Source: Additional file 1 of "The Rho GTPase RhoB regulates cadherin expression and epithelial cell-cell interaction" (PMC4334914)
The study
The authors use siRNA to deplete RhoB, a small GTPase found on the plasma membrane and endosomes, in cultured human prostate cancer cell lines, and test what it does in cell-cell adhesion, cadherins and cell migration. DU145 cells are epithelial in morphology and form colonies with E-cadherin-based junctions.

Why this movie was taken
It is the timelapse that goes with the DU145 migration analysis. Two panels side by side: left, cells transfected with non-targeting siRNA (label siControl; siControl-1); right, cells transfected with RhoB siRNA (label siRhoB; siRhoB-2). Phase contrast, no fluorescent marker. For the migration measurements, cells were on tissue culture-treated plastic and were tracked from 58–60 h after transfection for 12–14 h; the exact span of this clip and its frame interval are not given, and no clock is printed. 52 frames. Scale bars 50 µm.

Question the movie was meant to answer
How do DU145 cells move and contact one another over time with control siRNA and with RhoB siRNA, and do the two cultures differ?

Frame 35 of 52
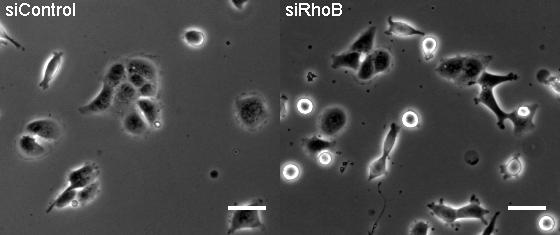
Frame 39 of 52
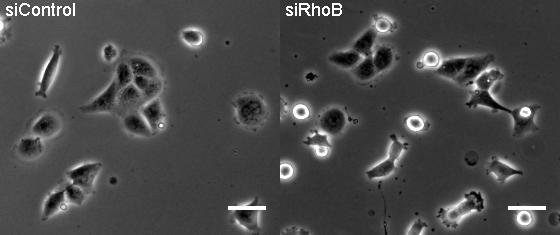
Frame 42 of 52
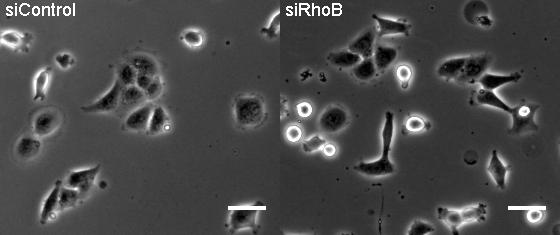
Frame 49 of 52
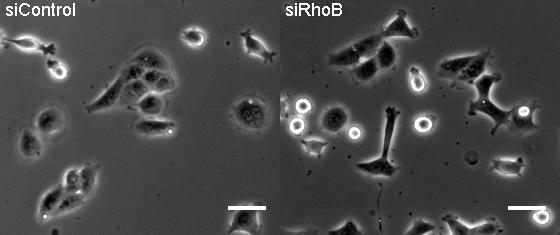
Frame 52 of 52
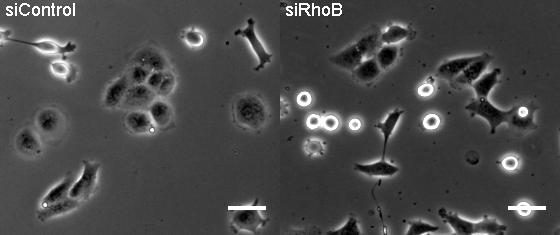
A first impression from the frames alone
A rounded, unspread cell makes a U-turn while its single knob swings round it. Seen: the cell keeps one small protrusion from frame 39 to 52. The knob points away from the flat pair and down (39-42), sweeps through the opposite side (43-47), and ends on the far side (49-52), roughly half a turn or more in one sense. The cell first moves about a scale bar away from the flat pair, then partly back, and the knob lies broadly on the side it is heading toward. My notes called this a passing collision. Inference: a stable polar protrusion, such as a leader bleb or weakly gripping foot, may steer a cell with little substrate grip. A rolling cell or one dragged by a tether is the alternative. Leader-bleb movement is known in other weakly adherent cells.

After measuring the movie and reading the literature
Rounded cell wanders with one small foot
One rounded RhoB-depleted prostate cancer cell meanders and partly turns back while its single small knob changes side, but whether the knob steers it is unproven, control cells have similar side-changing feet, and the same laboratory had already described this kind of wandering.

The claims that matter most cannot be tested here: there is no actin, myosin or adhesion marker, free specks could not be followed between frames, and sampling is sparse (about 14-16 minutes per frame if the clip spans the stated 12-14 h). The one steering test that could be run did not reach significance.

What is seen is one cell. A rounded RhoB-depleted DU145 cell carries one small knob through frames 33-52. By hand marking, the knob sweeps about 260 degrees, mostly in one sense, between frames 39 and 49. The body travels 137 um, reaches 59 um from its start and ends 40 um away. Stuck neighbours do not share the movement. The first reader's description therefore largely stands, with two corrections: in frames 33-37 the knob had moved about 215 degrees the other way, and the track is a meander with partial return rather than a U-turn.

Whether the knob leads is unsettled. It points toward the next step in 10 of 16 steps (mean cosine 0.22, p = 0.16), and in 6 of 7 large steps after frame 39 (p = 0.08). The best agreement is with motion three frames later (p = 0.035 after searching lags), an unpredicted delay in one track. In frames 41-46 the knob seemed to stay put while the body swung round it, but this weakened when window length was also searched (p = 0.09). The knob spread less than the body in only 5 of 15 windows and moved less in only 6 of 19 steps. I do not claim a pivot.

The knob alternates between a pale-ringed bead and a ragged dark patch. Three comparison sequences, two control and one knockdown neighbour, show dark feet that change side or sit on opposite sides. None keeps a single knob. So small side-changing feet are not confined to the knockdown, while the lasting single knob was seen once. I infer a weakly spread cell crawling with a foot that is re-aimed or replaced. Passive movement by flow is not excluded; a leader bleb is less likely because those are described under confinement.

The source paper, with all five figures viewed, reports faster single cells but no such foot. The same laboratory's 2012 paper describes RhoB-depleted cells that extend a single small protrusion, move briefly, choose another and turn often, and says single DU145 cells behave similarly without showing them. What is left as new is the lack of a visible several-foot phase in one sparsely sampled cell. I score it low.

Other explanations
1) Loose cell rolling or carried by medium flow, knob passive: about 15%. For: free specks are present, the body is poorly attached, and zero-lag agreement is weak. Against: stuck neighbours do not drift, one rounded neighbour moves less, reach stays 10-15 px in the image plane through about 260 deg, and knob angle does not lag motion (weak, one track). Not excluded.
2) Leader bleb steering: about 5%. For: smooth pale-ringed bead in some frames. Against: ragged in others, much smaller than the body, and leader-bleb migration as described in PMC5906457 is under confinement, whereas this is open plastic.
3) Dying cell with an attached fragment: about 5%. Against: body stays compact and mobile and the knob changes texture. The clip ends before its fate is known.
4) Towed by a thread or by the flat pair: about 5%. Against: no thread visible and the knob points away from the pair as the cell leaves. A thread below resolution is possible.
Sub-case of the best explanation: successive feet rather than one. For: jumps of 80 and 93 deg at 34-36, and opposite-side feet in all 3 comparison sequences. Against: from f37 on, every frame-to-frame change is about 46 deg or less.

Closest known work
PMC3376739 (opened; its figures and movies not viewed), same laboratory, 2012: RhoB-depleted PC3 cells are rounded, extend a single small protrusion, move one way briefly, then tumble with several protrusions and choose a different one; similar behaviour is stated for single DU145 cells, not shown. Same: knockdown, cell line, small single protrusion, frequent turns. Differs: turning there goes through several protrusions, and rounded cells show little net movement; here one knob is seen in each sampled frame. That difference is all that could be new, in 1 cell.
PMC4848558 (opened): weakly adherent monocytes move on plastic by rapidly reoriented curved sheets; differs in cell type, shape and chemotaxis.
PMC5906457 (opened): leader-bleb migration under confinement.
PMC5010735 (not opened; abstract only): run-and-tumble in zebrafish progenitors; a lead.

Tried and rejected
Body pivoting on a held foot: kept in my first draft, dropped after a check (p = 0.09; 5 of 15 windows). Steering at zero lag: not significant. Automatic knob detection: wrong in 7 of 20 frames, not used. Drift from whole panel or left patch: contaminated by moving cells. Automatic tracking of four comparison bodies: three failed and returned zeros, discarded; one used. Control v knockdown counts of knobbed cells: not made; one field per condition cannot support a comparison.

